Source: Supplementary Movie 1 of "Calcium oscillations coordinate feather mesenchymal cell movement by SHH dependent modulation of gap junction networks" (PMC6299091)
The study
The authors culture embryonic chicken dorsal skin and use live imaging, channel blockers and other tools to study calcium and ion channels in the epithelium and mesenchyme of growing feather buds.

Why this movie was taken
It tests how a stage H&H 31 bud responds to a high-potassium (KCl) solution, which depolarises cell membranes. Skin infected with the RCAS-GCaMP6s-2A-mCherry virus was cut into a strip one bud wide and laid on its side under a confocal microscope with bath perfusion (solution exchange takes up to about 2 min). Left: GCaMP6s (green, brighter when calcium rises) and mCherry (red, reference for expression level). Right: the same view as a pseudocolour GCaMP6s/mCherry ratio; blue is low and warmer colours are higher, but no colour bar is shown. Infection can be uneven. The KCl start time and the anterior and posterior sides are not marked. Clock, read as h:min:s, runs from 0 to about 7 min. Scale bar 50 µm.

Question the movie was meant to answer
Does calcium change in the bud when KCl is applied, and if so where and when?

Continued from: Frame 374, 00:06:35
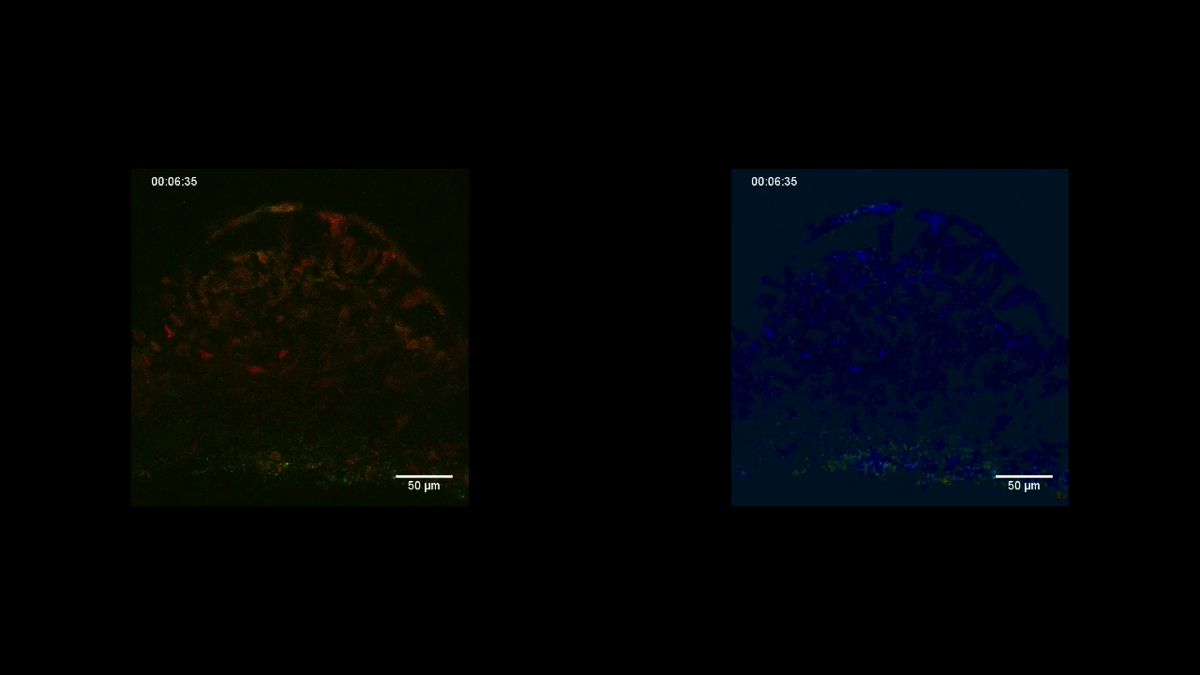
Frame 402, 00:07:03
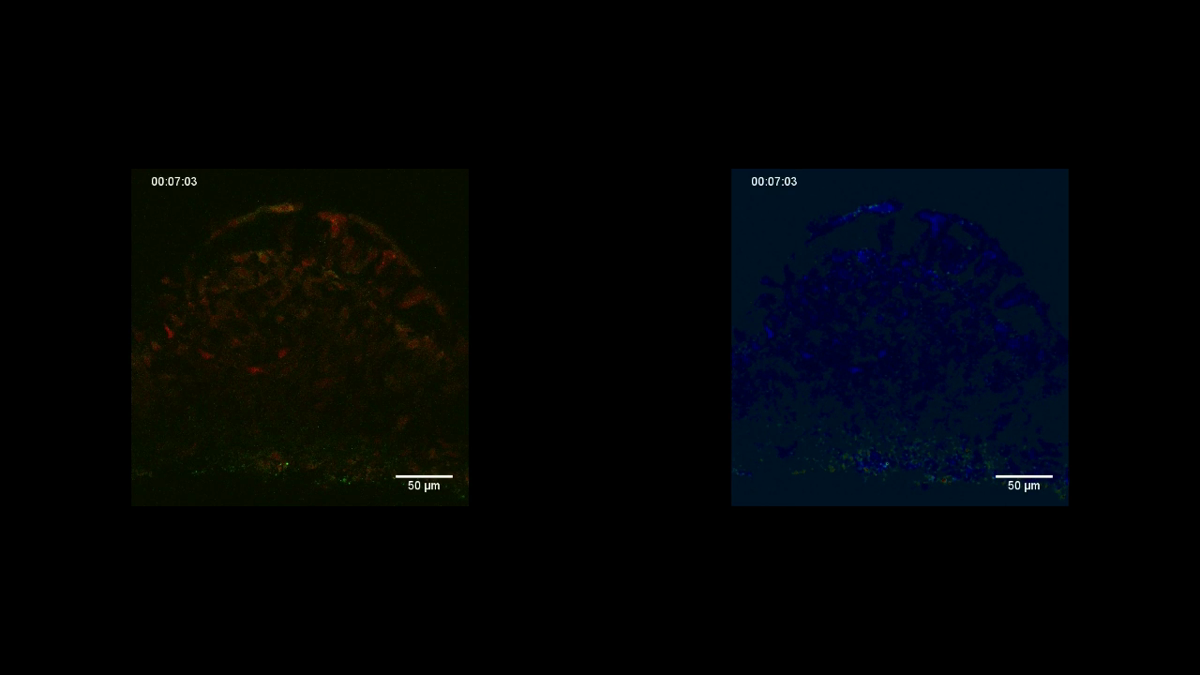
The bud stays quiet from 6:35 to 7:03, about three minutes after the KCl label disappeared. Weak points in the mesenchymal GCaMP6s/mCherry ratio along the shoulder and beneath the apex flicker without growing or joining up, and the shoulder's ratio remains about a fifth below its level before KCl. Pumps are probably holding calcium steady against a small leak, and there is still no rebound.

In the epithelium on the far side of the apex, weak points persist in the same stretch, somewhat clearer at 6:41 and 6:57. Averaged over the stretch the ratio matches that before KCl, so they show no lasting change in resting calcium.

Over the whole movie, the clear shared response is a reversible calcium rise in mesenchyme, strongest on one shoulder, beginning about 40 to 50 seconds after the KCl label, cresting at about 3:22 and already declining before the label went off. Its regions rose together but recovered at different rates. This fits voltage-gated entry, but this movie alone has no channel blocker and cannot exclude ER release or coupling. The epithelium showed only single-cell transients and no layer-wide rise; how far that means insensitivity is uncertain where infection is patchy.

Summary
The feather bud's mesenchyme keeps cytosolic calcium low, probably by pumping against a small leak, and raises it when entry or release outpaces pumping. At 0:00 a broad group of mesenchymal cells on one shoulder, with weaker neighbours in the core and beneath the apex, was already raised without KCl. They declined together over about a minute, the last cell by 1:15, and the bud was quiet when the KCl label appeared at 2:00.

From about 2:40 to 2:50 the mesenchymal GCaMP6s/mCherry ratio began to rise. Shoulder, lower flank, adjoining core and the mesenchyme beneath the apex climbed together, reaching half their rise near 3:00 with no travelling front, and crested at about 3:22. The shoulder reached about 2.5 times its level before KCl; other regions gained less, and the opposite flank rose only weakly and briefly. This fits depolarisation opening voltage-gated calcium channels, perhaps with ER release. The shoulder then fell steadily, losing about two-fifths of its rise by the time the label disappeared at 4:03, two-thirds by 4:28 and all of it by 5:31, and ended about a fifth below its earlier ratio. The labelled epithelium never rose as a layer, but single epithelial cells flashed, most strongly at 2:06 and 3:28 and again at 4:31.

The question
Yes for the mesenchyme. Calcium rises after KCl, mainly on one shoulder, with smaller rises in the adjoining core and beneath the apex. It starts about 40 to 50 seconds after the label, peaks near 80 seconds and reverses. The 2:00 frame shows the quiet baseline, 3:25 the peak, 4:28 recovery and 7:03 rest. The study's legend calls the responding region posterior mesenchyme, so the shoulder is the posterior side. In the study's H&H 34 and 35 stripe movies the mesenchyme also rises after the same label, about a minute later in two of them and somewhat later in a third, which makes a coincidental spontaneous episode unlikely.

The route is less certain. This movie has no blocker. The study's legends report that nifedipine, a voltage-gated calcium channel blocker, and gap junction blockers reduced the KCl response in older H&H 35 buds, so voltage-gated entry helped by coupling is likely here but not shown. Patchy infection and dim mCherry prevent firm claims about silent epithelium and the deep core.

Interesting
1. The region that responds to KCl is nearly the same as the one raised at 0:00, cell group for cell group. Its cells may be more excitable, with more calcium channels or a less negative resting voltage. The posterior bud mesenchyme is also where a zone that orients feather growth has been described (PMC8214094). The overlap is clear, its cause uncertain. Other buds in the study also begin raised and decline in the first minute, so the early activity may be recovery from mounting or the start of imaging. Longer recording before KCl, mock solution changes and voltage imaging would test this.

2. Calcium starts to fall about 40 seconds before the KCl label disappears, and its slope does not change when it does. I am confident of the timing, not the mechanism: channel inactivation, ER depletion or stronger pumping would all fit. Two other buds in the study also peak before washout, but a third peaks after it, so bath exchange matters. Longer KCl with a dye tracking exchange, with and without ER depletion, would separate these.

3. Cells rise together but recover separately: the lower flank has lost more than half its rise by about 4:00, while the deeper site, the adjoining core and the elongated upper-edge cell last tens of seconds longer. A common depolarisation, or coupling faster than the scan, could set the start, with each cell's own calcium supply and pumping setting the end. Single-cell tracking at faster scan rates, with pump inhibitors and gap-junction blockers, would test this.

